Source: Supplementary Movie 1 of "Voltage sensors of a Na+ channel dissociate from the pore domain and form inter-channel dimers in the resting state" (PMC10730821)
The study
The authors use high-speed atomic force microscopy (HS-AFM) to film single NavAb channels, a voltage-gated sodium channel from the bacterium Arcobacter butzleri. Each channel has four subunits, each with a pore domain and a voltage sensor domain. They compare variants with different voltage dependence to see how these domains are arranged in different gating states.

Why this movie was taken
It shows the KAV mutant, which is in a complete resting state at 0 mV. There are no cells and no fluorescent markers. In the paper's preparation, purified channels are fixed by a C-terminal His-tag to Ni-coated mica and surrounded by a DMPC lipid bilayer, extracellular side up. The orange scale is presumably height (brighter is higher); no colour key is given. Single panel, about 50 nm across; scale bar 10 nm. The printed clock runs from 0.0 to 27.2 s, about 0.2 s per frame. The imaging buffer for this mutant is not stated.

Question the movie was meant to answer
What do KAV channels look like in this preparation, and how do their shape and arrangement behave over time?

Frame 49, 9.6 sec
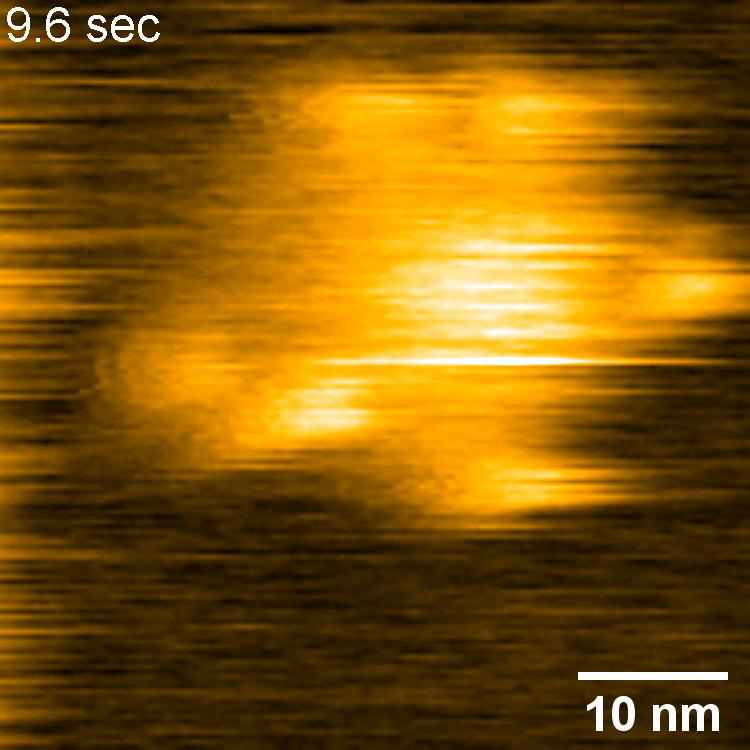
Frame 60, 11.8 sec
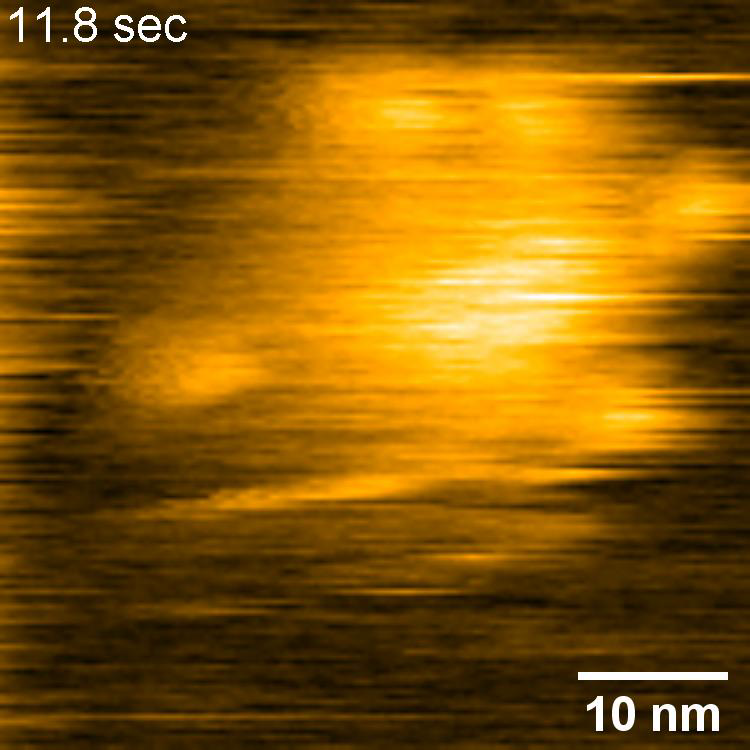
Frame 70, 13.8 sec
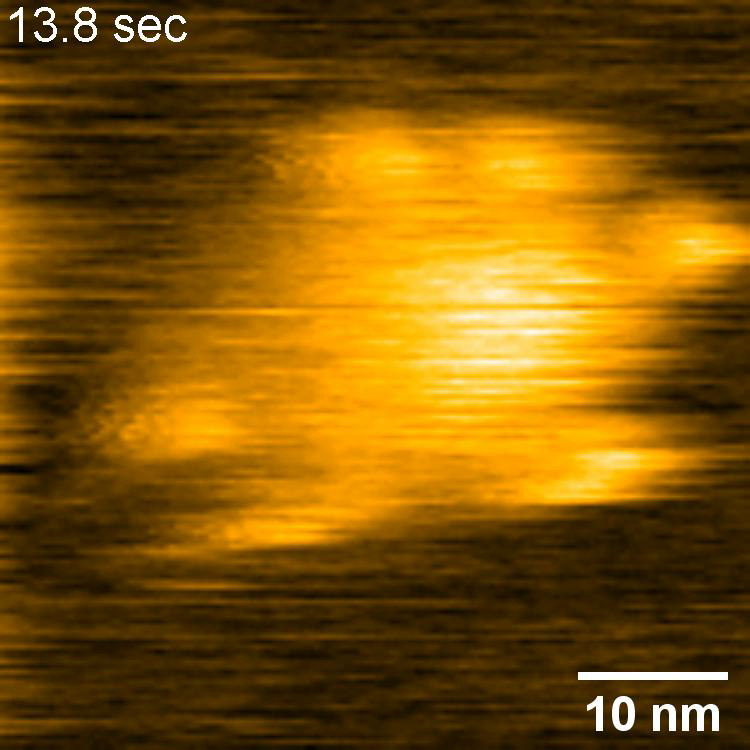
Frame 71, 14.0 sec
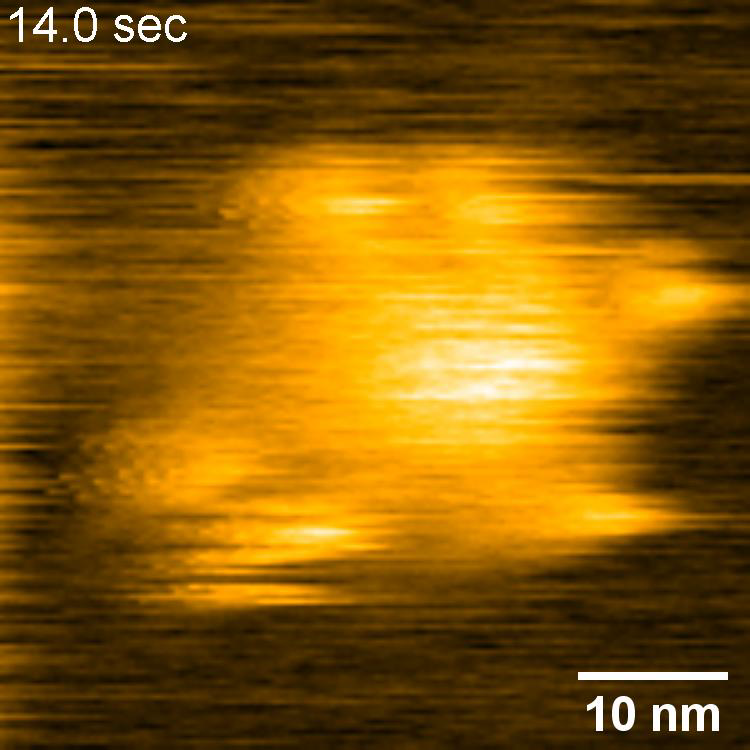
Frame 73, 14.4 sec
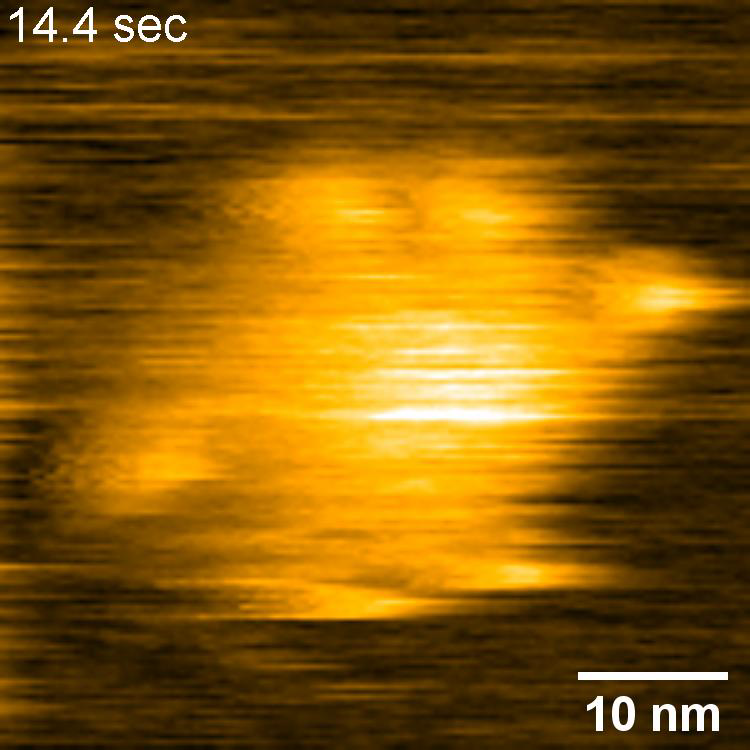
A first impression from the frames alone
The mobile particle becomes still while raised to core height, then turns mobile again when it drops. Seen: the particle is streaky at 8.4-9.2 s, then a compact, very high mound at nearly the same place from about 9.4 to 11.4 s, then only bands and an oblique streak at 11.6-11.8 s. The far-end member also stood high at 3.8 s before a long steady period. Notes linked inward position to height, but not height to loss of mobility. Inference: the raised form may be a distinct docked state, such as a channel tilted onto a neighbour or held by VSD contacts, rather than random bobbing. A loosely anchored particle lifted by the tip would be expected to jitter more, not less. A counterexample is the brief raised state at 12.8 s.

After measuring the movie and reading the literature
Wandering particle perches high once, then drops
Once in a 27-second film of a clump of poorly inserted sodium channels, a tall mound replaced a restless edge particle, about 5 nm further in and roughly 2 nm higher, and kept still for 2 seconds, but a similar mound at the other end was tall without being still.

Two tests that the docking claim needs cannot be run here: varying tip force, and following one particle between frames. A third, whether height brings stillness elsewhere in the cluster, was run and came out against it.

What is seen is one event. The movie shows a clump of KAV channels with a near-end particle that usually wanders so fast that the scan draws it as bands. At 9.4 s, within one frame, the low patch empties and a compact bright mound appears 5.4 nm further in, beside the left lobe. It is present in 11 of 11 frames to 11.4 s and gone in the next. The site is bright in 13 of 137 frames: this run, one frame at 12.8 s within about 0.2 nm of the same spot, and one at 26.8 s about 2 nm off. Only 1 of 3 visits is sustained. Calibrated on the authors' profile, the rise is from about 4 to about 6.3 nm, the upper value extrapolated.

The stillness is real for that run. Raised steps have a median of 0.8 nm, maximum 1.0 (n=10), against 3.7 nm (n=15) shortly before once doubtful detections are removed. Two of those 15 earlier steps were also small. Neighbouring particles did not become steadier (top right 1.41 then 1.39 nm, bottom right 1.71 then 2.18), and the mound is not clipped.

Several measurements go against the first reader's account. The mound is not where the mobile particle was. The far-end mound moves 0.9-3.8 nm between consecutive raised frames and drops out repeatedly. Among unraised frames, height does not predict the next step, and streakiness does not fall. Identity is open: the low patch is as empty in 15 of 124 frames without a mound, and is occupied at 26.8 s when a mound is present.

My best reading, at about 55%, is that a loosely held particle became wedged in a pocket at the cluster edge, location rather than height stopping it. Wedging, tilt, voltage-sensor contact and tip pushing are all untested.

The paper presents this as a failed preparation, with particles protruding 3-4 nm instead of about 1 nm, and its figures do not describe the episode. None of four other movies opened shows a comparable cluster. Height-judged tilting in less mobile clusters is already reported for FocA. What remains new is a single switching episode in a badly inserted sample, of low biological weight.

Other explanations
A different object (lipid, denatured protein, another particle) lands while the mobile one is elsewhere. For: frame 135 shows a mound with the low patch still occupied; 15 unraised frames have an empty low patch; loose patches lie below the cluster in frames 64-69. Against: both changes coincide at frames 47-48 and the patch is empty in all 12 frames 48-58 and 65. About 20%.

Tilting onto a neighbour without stacking. For: tilt judged from height is reported in FocA clusters, more at the periphery (PMC12412613). Against: no subunits resolved; about 2 nm is large. About 12%.

Specific voltage-sensor docking. For: the paper proposes such contacts for E32Q/N49K and the spot is reused once. Against: an in-plane dimer does not predict a 2 nm rise; badly inserted sample. About 5%.

Tip, feedback or display artefact alone. For: a single bright line in the mound in frame 53; fast wide scans damage these samples. Against: 11 consecutive frames, steady neighbours, no clipping. About 8%. Tip force helping entry or exit is untested under every reading.

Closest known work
PMC12412613 (opened, passages; nearest): HS-AFM of FocA and GlpF clusters; tilt judged by height, more at the periphery; tighter clusters more tilted and less mobile. Same: height or tilt together with low mobility in clusters. Differs: well-inserted proteins, comparison between lipid mixtures. Left as new: one particle site switching within a frame between low-mobile and raised-still.

PMC10730821 (source, opened): same movie; reports abnormal height and clustering, not the switching.

Abstracts only: PMC9712761 (HS-AFM of membrane-mediated association); PMC6255864 and PMC7538599 (height spectroscopy and line scanning; height states under a fixed tip, not docking in a cluster); PMC9204084 (KcsA clustering by fluorescence, no topography).

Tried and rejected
Left-lobe tracking and generic peak finding: template jumped, shoulders filled the windows. Streakiness: no difference. Patch correlation alone: inflated by mound contrast, so steps were used. First step estimate: box-edge detections removed, which lowered the contrast. General height-versus-step relation: absent. Low-patch emptying as proof of identity: fails, 15 of 124 unraised frames also empty and frame 135 not empty. Movie 2 correlation: detector switches between subunits. Literature searches gave no report of the same event. Tip force and scan direction: no data.

